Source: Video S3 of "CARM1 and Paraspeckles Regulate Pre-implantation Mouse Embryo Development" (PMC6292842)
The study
The authors examine CARM1, a histone-methylating enzyme, and paraspeckles (nuclear bodies built on the long noncoding RNA Neat1 with proteins such as p54nrb) in pre-implantation mouse embryos, by depleting individual components.

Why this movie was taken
It is one of three time-lapse movies comparing control, p54nrb-depleted and Neat1-depleted embryos. Zygotes (C57BL/6 x CBA F1 crosses) were injected with antisense oligonucleotides against Neat1 (or, if Video S2, p54nrb siRNA) plus Gap43-GFP mRNA as an injection marker, then filmed in culture from the 2-cell stage. Single panel, one embryo, transmitted light (DIC), greyscale; no fluorescent marker is shown. Methods state one time point every 30 min and z steps of 5 µm; no clock is printed. The white scale bar is unlabelled (10 µm in the matching figure).

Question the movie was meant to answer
How does an embryo depleted of a paraspeckle component divide and develop in culture from the 2-cell stage?

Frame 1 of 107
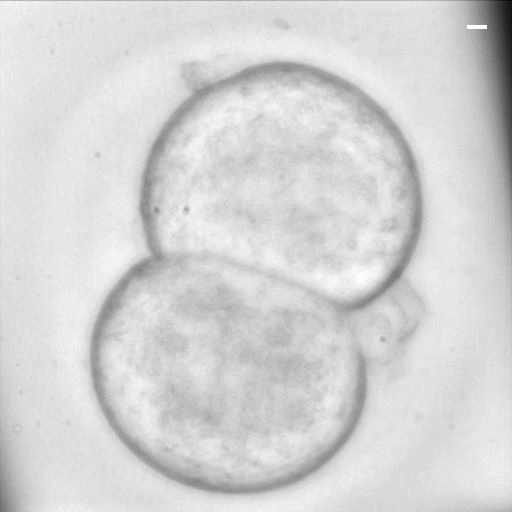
This is a mouse embryo at the 2-cell stage, its two large, similar-sized blastomeres produced by the zygote's first cleavage. Such blastomeres normally divide without growing, so each round halves cell volume. After the 8-cell stage they compact through E-cadherin adhesion and polarise, then form a blastocyst with an outer trophectoderm and an inner cell mass. The mouse genome's major activation comes at the 2-cell stage, so development soon depends on the embryo's own nuclear RNA control. Paraspeckles, classically built on Neat1 RNA with p54nrb, belong to that machinery, although a later study reports that another RNA, LincGET, rather than Neat1, is needed to assemble them in 2- to 4-cell embryos (PMC11402786). CARM1 methylates histone H3 and, in other work, favours inner-cell-mass fate. The experiment asks how far cleavage can proceed when a paraspeckle component, probably Neat1 here, is depleted from the zygote onward.

For now the embryo looks healthy. Both blastomeres have smooth, intact outlines and evenly granular cytoplasm, with no blebbing or fragmentation. They remain rounded with a deep cleft between them, meeting along a broad curved interface, as expected well before compaction. The small body in the cleft is probably a polar body; the scrap on the upper blastomere may be another remnant. Neither cell shows a furrow, so both are probably in interphase, although the nuclei are not clearly resolved. Paraspeckles cannot be seen without a label, so depletion itself is not shown.

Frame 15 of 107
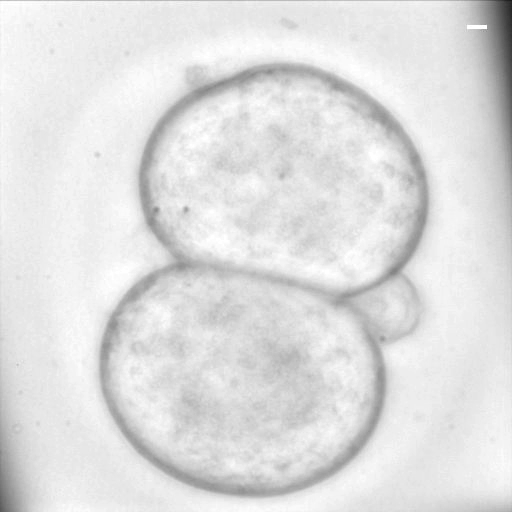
The embryo is still at the 2-cell stage after about 7 h, if frames are 30 min apart, with no furrow or extra cell in either blastomere. This is not yet evidence of delay: the mouse second cell cycle is long, typically around 20 h and mostly G2, the period when the embryo's own genome becomes strongly active. Losing a paraspeckle component has therefore not visibly harmed the cells so far.

The blastomeres do slowly adjust against each other. Both become slightly more oval, and their curved interface straightens, mainly in the later part of the interval. Probably cortical tension is evening out, or the pair is turning slightly within the zona, which would also change the view. The outer cleft stays deep, so this is not early compaction. Cytoplasmic granules rearrange between frames, consistent with living, active cytoplasm, and the membranes remain intact. The small body persists in the cleft with a rounded outline, supporting its identity as a polar body.

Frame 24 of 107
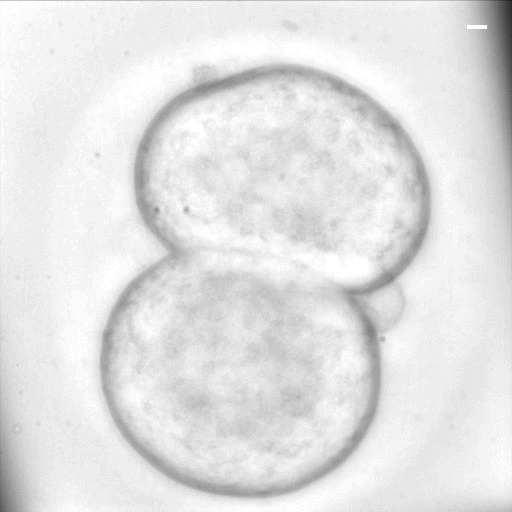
The embryo is still in its long second interphase about 11.5 h into filming, with neither blastomere showing a cleavage furrow. Because its age at the start is unknown, this remains compatible with the normal length of the 2-cell stage and does not yet show an arrest.

The blastomeres continue to shift against each other. From about the middle of the interval, their sharp contact line softens into a pale band. The polar body sinks behind the edge of the lower cell until only a sliver shows at about 9.5 h, then partly re-emerges in the cleft. The pair is probably rocking or rolling slowly within the zona, tilting the contact relative to the light path. Fusion or early compaction is less likely, since the clefts stay deep and the lower blastomere becomes rounder. The upper cell's flank beside the small remnant flattens into a shallow dent, suggesting a pliable cortex.

In the lower cell, denser cytoplasm is now more clearly central within a paler periphery, probably organelles gathered around the nucleus, although the tilt could contribute. Both cells remain intact, with no fragmentation.

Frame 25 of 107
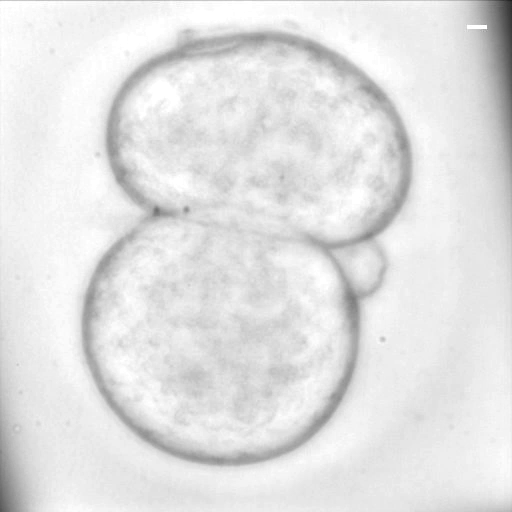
The embryo is still at the 2-cell stage about 12 h into filming, and the main change is a jump of the whole pair within one interval. Both blastomeres and the polar body move together the same way, while specks that seemed to lie inside the upper cell stay put and so do not belong to it. This is drift of the embryo or dish, not cell migration.

The pair also turns or refocuses slightly: the polar body is more exposed again in the cleft, and part of the contact sharpens from a pale band into a thin line. That supports the earlier reading of rolling and argues against fusion or compaction.

The upper blastomere looks a little longer and flatter, parallel to the contact, and its dented flank is fuller. Tilt could explain this; stretching before division is possible, but no furrow or spindle is visible. Both cells remain intact, so mitotic entry is not yet shown.

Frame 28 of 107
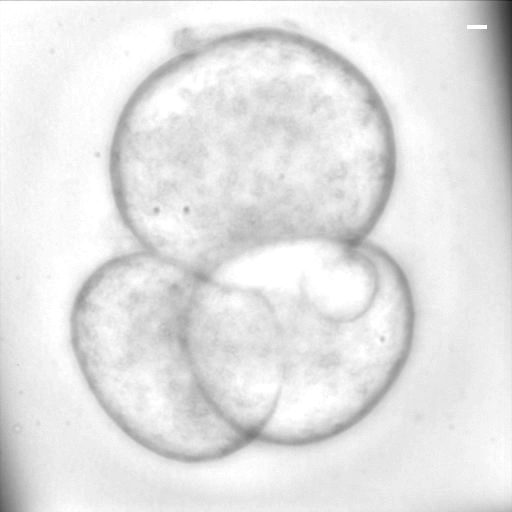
The lower blastomere completes the second cleavage, taking the embryo to a transient 3-cell stage about 13 h into filming. It is still one round cell half an hour after the previous frame, and one interval later two smooth-edged daughters of similar size overlap in the view. Furrowing therefore fell between exposures, as a fast actomyosin-driven cytokinesis would. The daughters then settle against each other, and the polar body now lies over one of them.

Mouse embryos blocked from transcribing usually arrest at two cells, so this division suggests that genome activation was sufficient in at least this blastomere despite the depletion.

The upper cell stays undivided but changes from oval to nearly spherical, and its dent disappears. This may be mitotic rounding, although losing the broad contact with its neighbour could also let it relax. The earlier idea that its elongation heralded division is not supported. Such asynchrony between sisters is common in normal embryos.

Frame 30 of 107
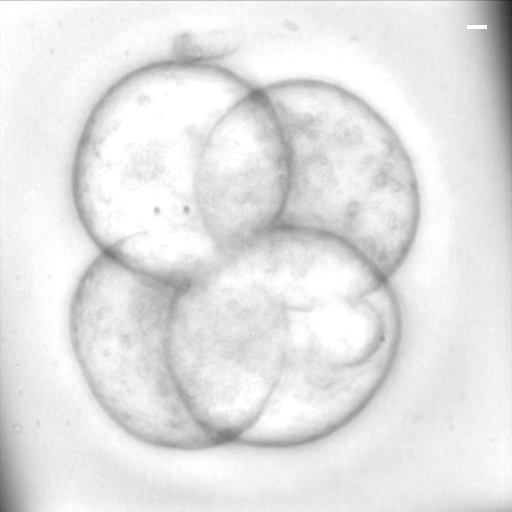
The upper blastomere now completes its second cleavage, bringing the embryo to the 4-cell stage about 14.5 h into filming. It is still a single rounded cell after the first half hour, then becomes two smooth daughters of similar size, so cytokinesis again falls within one interval. Division this soon after its rounding favours mitotic rounding over simple relaxation.

The sisters divided roughly 1.5 h apart, within ordinary asynchrony. Both have now passed the 2-cell stage, where embryos blocked from transcribing usually arrest, so depletion has evidently left enough genome activation for this cleavage. That does not test later fate decisions.

The four cells promptly repack: one daughter of the first division moves into the open space beneath the upper pair, and the polar body shifts farther over it. Probably the new daughters' shape change and confinement by the zona drive this. The cells overlap at different depths, so their three-dimensional arrangement is uncertain, but their rounded outlines and deep clefts show no compaction.

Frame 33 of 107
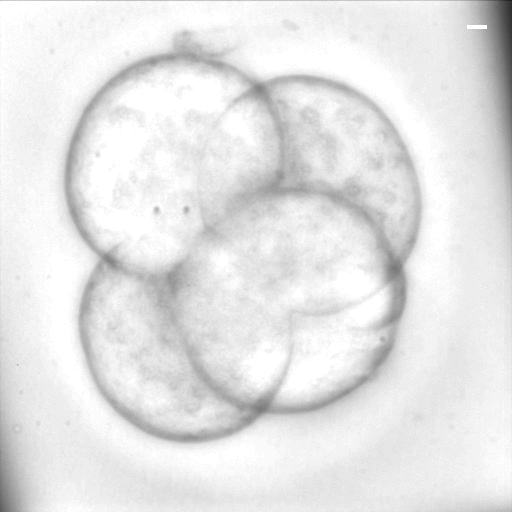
The embryo stays at the 4-cell stage from about 14.5 to 16 h, while its blastomeres keep settling into closer packing. The daughter lying beneath the upper pair slides steadily toward the centre, by roughly a sixth of its diameter, and overlaps its upper neighbour more at each step. The other daughter of the first division shifts slightly inward alongside it. The lines crossing the moving cell are neighbours' borders seen through it and were already present, so they do not indicate a new furrow.

The embryo is probably approaching a tetrahedral arrangement, common at four cells, as weak adhesion and zona confinement favour more contacts. Rolling may contribute, because cells at different depths shift unequally, but simple drift does not fit: the outer remnant barely moves.

The polar body reverses its earlier course, sliding outward to the cleft between the two overlapping cells, passively carried or squeezed there. All four cells remain round and intact, probably in early interphase, with no sign of compaction or damage.

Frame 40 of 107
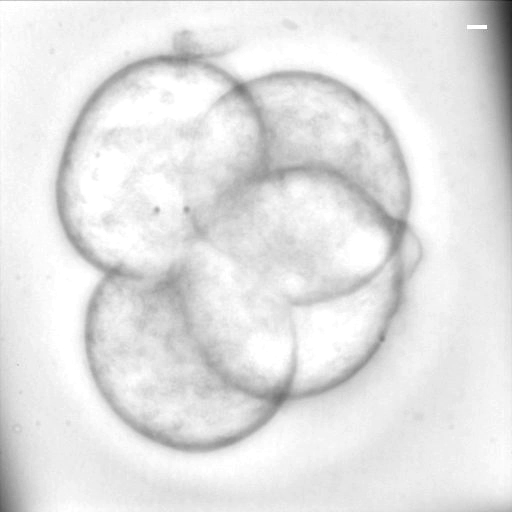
The embryo remains at the 4-cell stage about 19.5 h into filming, and its cells turn together while packing closer. The upper pair shifts sideways, the daughter at the far end of the cluster moves the opposite way, and the inward-moving daughter keeps advancing over its upper neighbour. This shared sense of rotation, mostly in the first half of the interval and slower afterwards, suggests the group is turning inside the zona. The outer remnant stays put as the upper cell slips past, so it is probably attached to the zona; its stillness therefore did not rule out rotation earlier.

The overlapping daughter also loses some roundness, with a flatter upper border and a sharper shoulder, probably from pressing on its neighbours or from changing view. The polar body moves farther than the cells and bulges from the outer cleft, as if squeezed out passively.

No furrow appears. At 5 to 6.5 h after the two second-cleavage divisions, this is well inside a normal third cell cycle, which lasted about 13.5–14 h in the companion embryo of the same study that went on to form a cavity, presumably the control. Deep clefts show no compaction, and intact outlines show no damage.

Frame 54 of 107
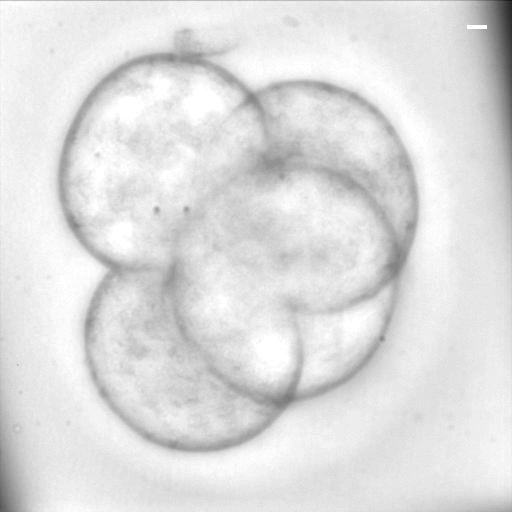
The embryo remains at the 4-cell stage about 26.5 h into filming, its blastomeres holding almost still and none furrowing. Roughly 12 to 13.5 h have passed since the two second-cleavage divisions. The companion embryo of this study that went on to form a cavity, presumably the control, spent about 13.5–14 h at four cells, so this embryo is only now reaching the time when division would be due, and is not yet shown to be slow.

The polar body slips out of sight from the outer cleft early in the interval. It was probably carried behind the cells as they turned, although leaving the focal plane would look the same. Afterwards the cells shift by no more than about a twentieth of a diameter over several hours, so the repacking that followed cleavage has largely reached a stable arrangement, with contacts and zona confinement in balance.

Where the two overlapping cells meet the other upper blastomere, a dense patch gradually strengthens, while that blastomere's inner border blurs. Probably tilted contacts and overlapping cytoplasm produce this; cortical actin or adhesion cannot be inferred without labels. Deep outer clefts rule out full compaction, and the cells remain intact.

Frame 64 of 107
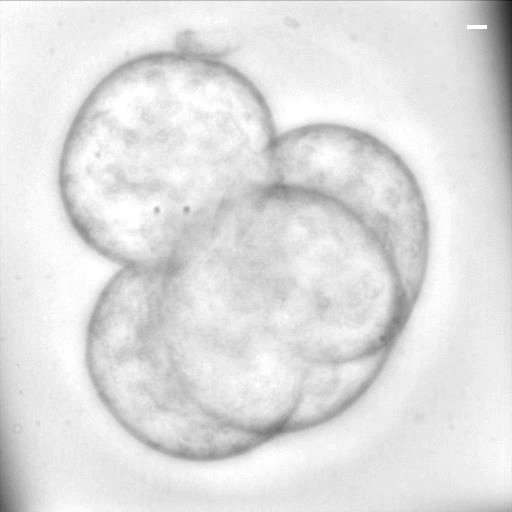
The embryo is still at four cells about 31.5 h into filming, some 17 to 18.5 h after its second-cleavage divisions. The companion embryo of this study that formed a cavity, presumably the control, had divided after about 13.5–14 h, so all four blastomeres here now run some 3 to 5 h longer. It could be an arrest, but this movie alone cannot separate depletion from stress caused by injection, culture or repeated illumination, or from ordinary variation between embryos.

Its cells remain mobile. They repack little at first, then within the last hour the overlapped upper cell slides by about a sixth of its diameter, with the central cell following partway and the end daughter barely moving. The other upper blastomere stays put, so this is probably a partial roll within the zona, not drift. The notch between the upper pair deepens as their overlap shrinks, and the dense patch there weakens, supporting overlap as its cause.

The cells show no furrow, compaction or fragmentation: they look intact but stalled, not dying.

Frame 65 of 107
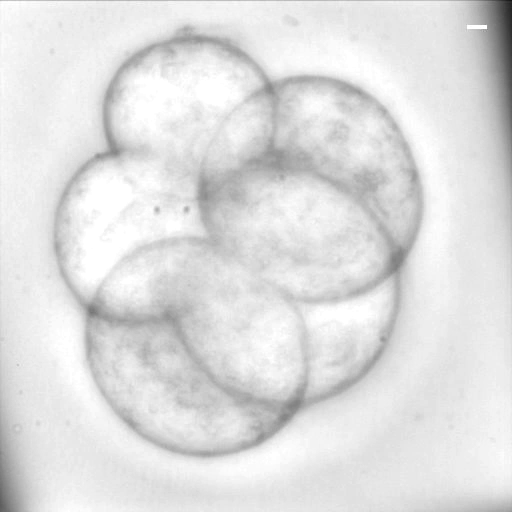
One of the upper pair, the blastomere beside the outer remnant, completes its third cleavage, taking the embryo to five cells about 32 h into filming. The possibility of complete arrest no longer holds: this cell was slow, dividing some 17 to 18 h after its last division, but it could still build a spindle and finish cytokinesis within one interval. Its two smooth daughters match in size, each about four-fifths of the mother's diameter, as expected when volume is halved without growth.

As the daughters spread apart along the embryo's edge, one presses the remnant flatter, probably against the zona. The other upper blastomere slides into overlap with this daughter, and the central cell shifts the same way, while the far-end cell barely moves. This is repacking around the new pair rather than drift.

The other three cells show no furrow, so they remain delayed. Rounded outlines and deep clefts show no compaction, and no cell fragments.

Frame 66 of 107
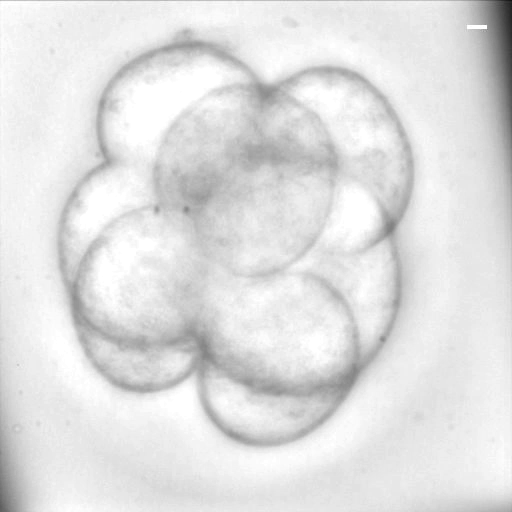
Two more blastomeres complete their third cleavage almost together, taking the embryo from five cells to seven at about 32.5 h. The other upper blastomere is replaced by two overlapping daughters, one bulging over the embryo's centre. The far-end cell becomes two lobes with a fresh cleft between them. Each pair has smooth, similar-sized daughters, as expected from symmetric cleavage, and cytokinesis again falls within one interval.

The central cell is still undivided: its long borders persist beneath its neighbours and its outline keeps the full size of a 4-cell blastomere. It now lags its sister, the far-end cell, which divided about 19.5 h after they were born.

Three of the four blastomeres divided within about an hour, so whatever lengthened this cycle probably acted on them similarly. Counted in frames, this stage lasted about 1.3 to 1.4 times as long as in the companion embryo that formed a cavity, presumably the control. The slowing therefore does not rest on the assumed 30 min interval, provided both were filmed at the same rate.

Deep clefts and rounded outlines show no compaction, and no cell fragments.

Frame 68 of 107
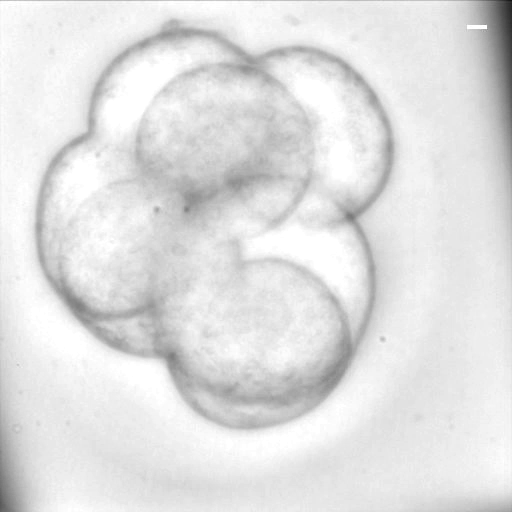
The embryo settles at seven cells by about 33.5 h, as its new daughters relax after cytokinesis and nestle together. The upper-central daughter slides away from the middle during the first half hour, while the lower pair overlaps more and the small outer lobe at the far end tucks beneath its neighbour. Weak adhesion and zona confinement probably drive this. In the second half hour the whole embryo also drifts, while nearby specks stay put.

As the upper daughter withdraws, a sharp notch appears in the central region and becomes clearer. It is probably where the borders of two overlapping neighbours cross in front of or behind the central blastomere, rather than a new furrow: that cell's outline can still be followed and still spans the full diameter of a 4-cell blastomere, about a quarter to a third wider than the new daughters. It is therefore probably the last of the four left to divide, over 20 h after its own birth and an hour after its sister.

Several outer clefts become shallower, but individual cells stay rounded with distinct borders. This fits repacking after mitosis better than compaction, which usually begins hours into the 8-cell stage. No cell fragments.

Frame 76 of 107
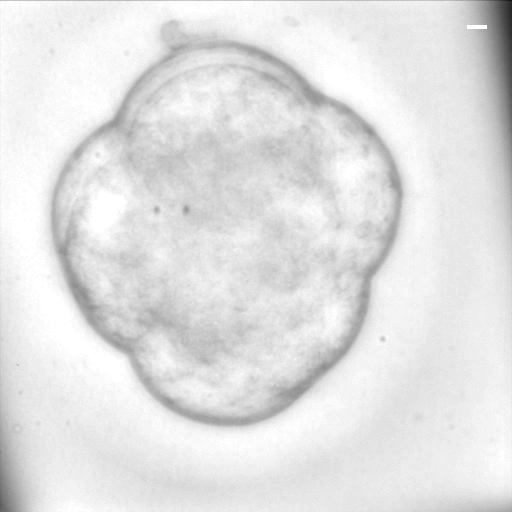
The embryo first probably completes its third cleavage, reaching eight cells at about 34 h, then begins to compact. Within half an hour the large outline of the central blastomere is lost: a cell about four-fifths as wide takes its place at the embryo's edge, and another border appears beside it over the centre. This blastomere had waited about 21 h since its own birth, 1.5 h longer than its sister. Overlap keeps the count slightly uncertain. The gap between these cells shrinks to a small pocket, which closes over the next couple of hours.

The outer clefts then become steadily shallower and the internal cell borders fade, while the outer edge stays sharp, so defocus is an unlikely cause. The top of the embryo also draws inward, leaving the remnant standing clear, probably still held by the zona. By 37.5 h, some 3.5 to 5.5 h after the third cleavages, compaction is well under way. The presumed control embryo also flattened about 5 h after reaching eight cells, so this step comes late on the clock but not late for its stage.

In other mouse embryos, E-cadherin contacts spread as actomyosin tension rises at the free surfaces, pulling cells flat against one another. That probably drives this change, although neither is labelled. Several lobes and notches remain, so compaction is partial and the cells have not fused. Despite the presumed depletion, adhesion and contractility seem sufficient to start compaction. This does not show normal polarity or cell fate.

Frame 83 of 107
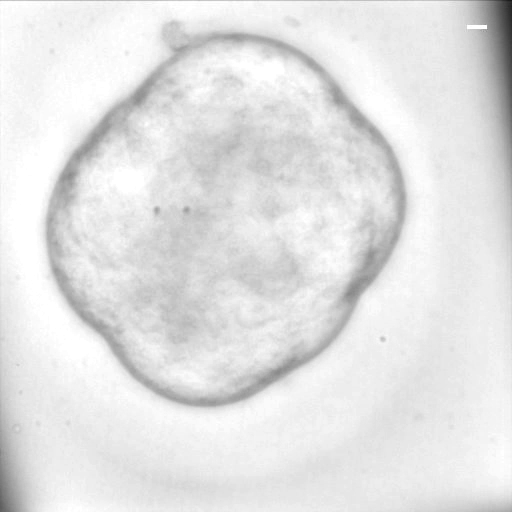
The embryo's compaction advances steadily between about 37.5 and 41 h, roughly 7 to 9 h after its third cleavages. The cells flatten further against one another: the cleft on the side nearest the remnant becomes almost level with the surface, most others become shallow dents, and the double border of the cap fades. The embryo as a whole stays slightly elongated, so the change lies in the contacts between cells rather than in its overall proportions. This fits spreading contacts and tension at the free surfaces, although neither is measured here.

The remaining clefts and lobes shift around the edge in the same direction while the remnant stays put, so the cluster is probably also turning slightly within the zona. The cap meets the remnant again, reversing the gap noted earlier. One dense notch persists opposite the most smoothed side, probably where two cells overlap, so compaction is advanced but incomplete.

No new furrow or fragment appears. The presumed depletion therefore has not prevented advanced compaction, but polarity and fate remain untested.

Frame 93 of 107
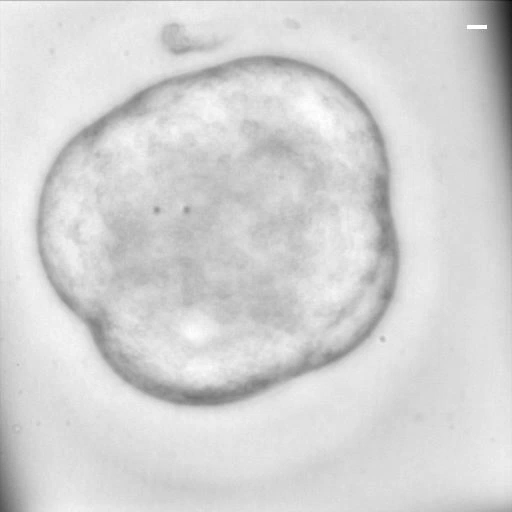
The embryo stays compacted between about 41 and 46 h and turns slowly inside the zona. Its clefts move around the edge in the same direction while the remnant stays behind, so this is rotation rather than separate cell movements. The dense notch left open earlier largely flattens as it travels, within about 2.5 h, consistent with its cells pulling into closer contact or with overlap easing in the new view.

Tightening is not uniform, however. One cleft deepens and the opposite flank becomes slightly concave. Local rounding before division is possible, but turning could also bring deeper clefts into profile. The surface also separates from the remnant, helped by a small shift of the embryo late on.

Cytoplasm looks denser centrally and paler peripherally; organelle redistribution or overlapping cells could explain this. The clear round patch in one cell could be a nucleus or vacuole, and is not evidence of a blastocoel.

No fourth cleavage is recognisable roughly 12 to 14 h after the third. The presumed control began its fourth cleavage after about 13 h, so this is close to the expected time and does not yet show another slow cycle; compaction also hides inner borders and could conceal divisions.

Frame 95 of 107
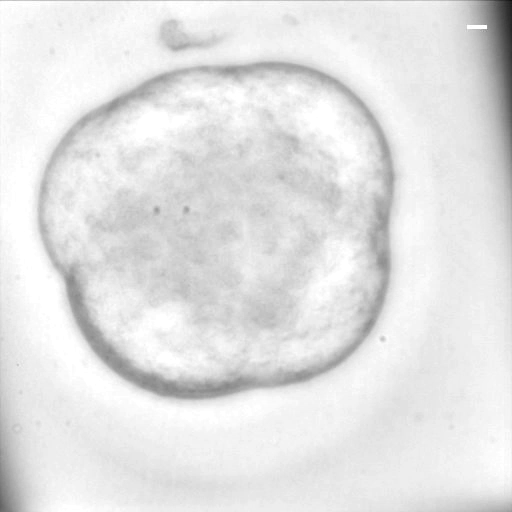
The compacted embryo keeps turning inside the zona, reaching about 47 h with no recognisable new division. Its clefts all travel around the edge in the same direction, by roughly 10 to 15 degrees within the hour, while the remnant hardly moves. The unequal steps suggest some tilt or slight cell adjustment as well. Zona confinement probably lets the cluster roll passively as contacts and surface tension shift.

The cleft that had deepened becomes narrower as it moves, the concave flank opposite fills out a little, and shallow dents show at the top and bottom. These changes balance out, so compaction neither clearly advances nor reverses. No daughter pair appears beside the deepened cleft, which weakens the idea of rounding before division there.

The clear round patch brightens, then blurs into the pale cytoplasm around it while its cell turns. A nucleus or vacuole leaving focus would explain this; it does not grow like a blastocoel. About 14 h after third cleavage, a slow fourth cycle remains possible, but hidden divisions cannot be excluded.

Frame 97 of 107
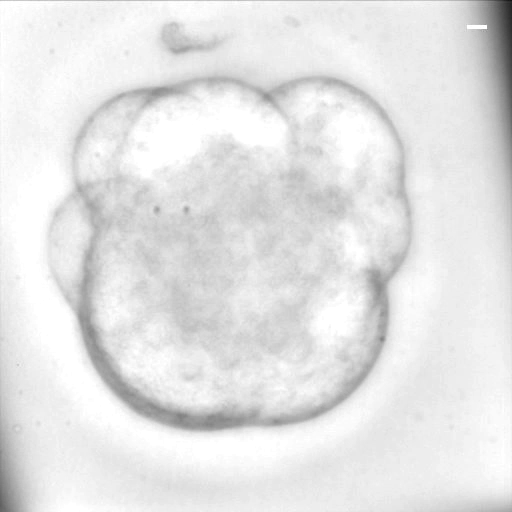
Several cells of the compacted embryo now round up, and at least two probably complete their fourth cleavage, taking it past about eight cells at roughly 48 h. In the first half hour, the cells nearest the remnant bulge into separate lobes with sharp, overlapping borders, while the opposite half stays smooth. One interval later, a large lobe on each flank gives way to two smaller ones. The pale bulge beside the compacted half is probably one new daughter, although overlap makes the count uncertain.

In other mouse embryos, mitotic cells stiffen their cortex and round up, temporarily shrinking neighbour contacts before flattening again. That explains this local loosening better than general adhesion failure, and no cell fragments. The cluster also shifts away from the fixed remnant, perhaps pushed by the rounding cells.

About 15.5 h after third cleavage, this supports the slow fourth cycle suggested earlier, so the presumed depletion has not stopped division. Whether any daughter was placed inside cannot be seen.

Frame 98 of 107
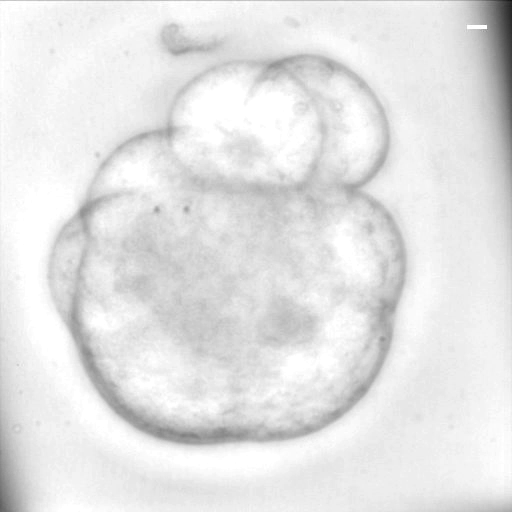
Two cells beside the remnant now round up and partly detach from the compacted mass, about 48.5 h into filming. Both positions were already lobes half an hour ago. Now the inner one shows an almost complete circular outline, and its neighbour has slid partly behind it, opening a deep notch against the flank. Both are smooth-edged, match in size and are only about four-fifths as wide as the lobes that rounded up an hour earlier, as expected once a cell has halved its volume. They are therefore probably fresh fourth-cleavage daughters that have not yet flattened again, rather than cells about to divide. The inner lobe seems to have become smaller within the last half hour, so it may have divided just now, but overlap prevents matching each daughter to its mother. Exclusion from compaction is possible if they stay apart.

The pair moves toward the remnant while the rest shifts away, lengthening the embryo along that axis. This is unlike simple drift and fits rounded cells bulging out and pushing their neighbours. In other mouse embryos, blastomeres bulge strongly out of the compacted mass as they divide at this stage (PMC2781390).

The far side stays smooth and compacted, and the deep flank cleft becomes shallower, perhaps as cells there flatten again after division. Loosening therefore remains local, and no cell fragments.

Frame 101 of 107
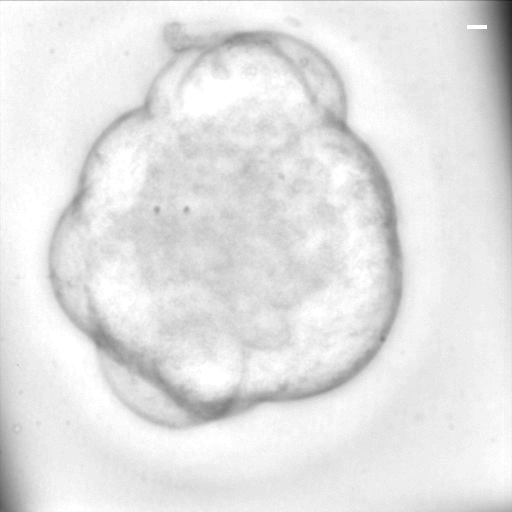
The two rounded cells beside the remnant are being drawn back into the compacted mass by about 50 h, while loosening moves to the opposite side. The inner cell's nearly complete circular outline opens within the first half hour. The pair then overlaps more, and the deep flank notch becomes shallower until only a low double cap remains. This fits cells regaining neighbour contacts after mitosis, and weakens the idea that they were excluded; turning may contribute.

The far side, smooth until about 49 h, gains a second border half an hour later, then an outward lobe overlapping a pale rounded cell. Probably another cell has rounded or divided there as the asynchronous fourth cleavage continues. Overlap prevents a secure count, and rotation could instead be revealing a cell that was hidden.

The cluster also shifts until its cap meets the remnant. Elsewhere the cells stay broadly compacted and none fragments. No blastocoel is recognisable, so blastocyst formation remains untested.

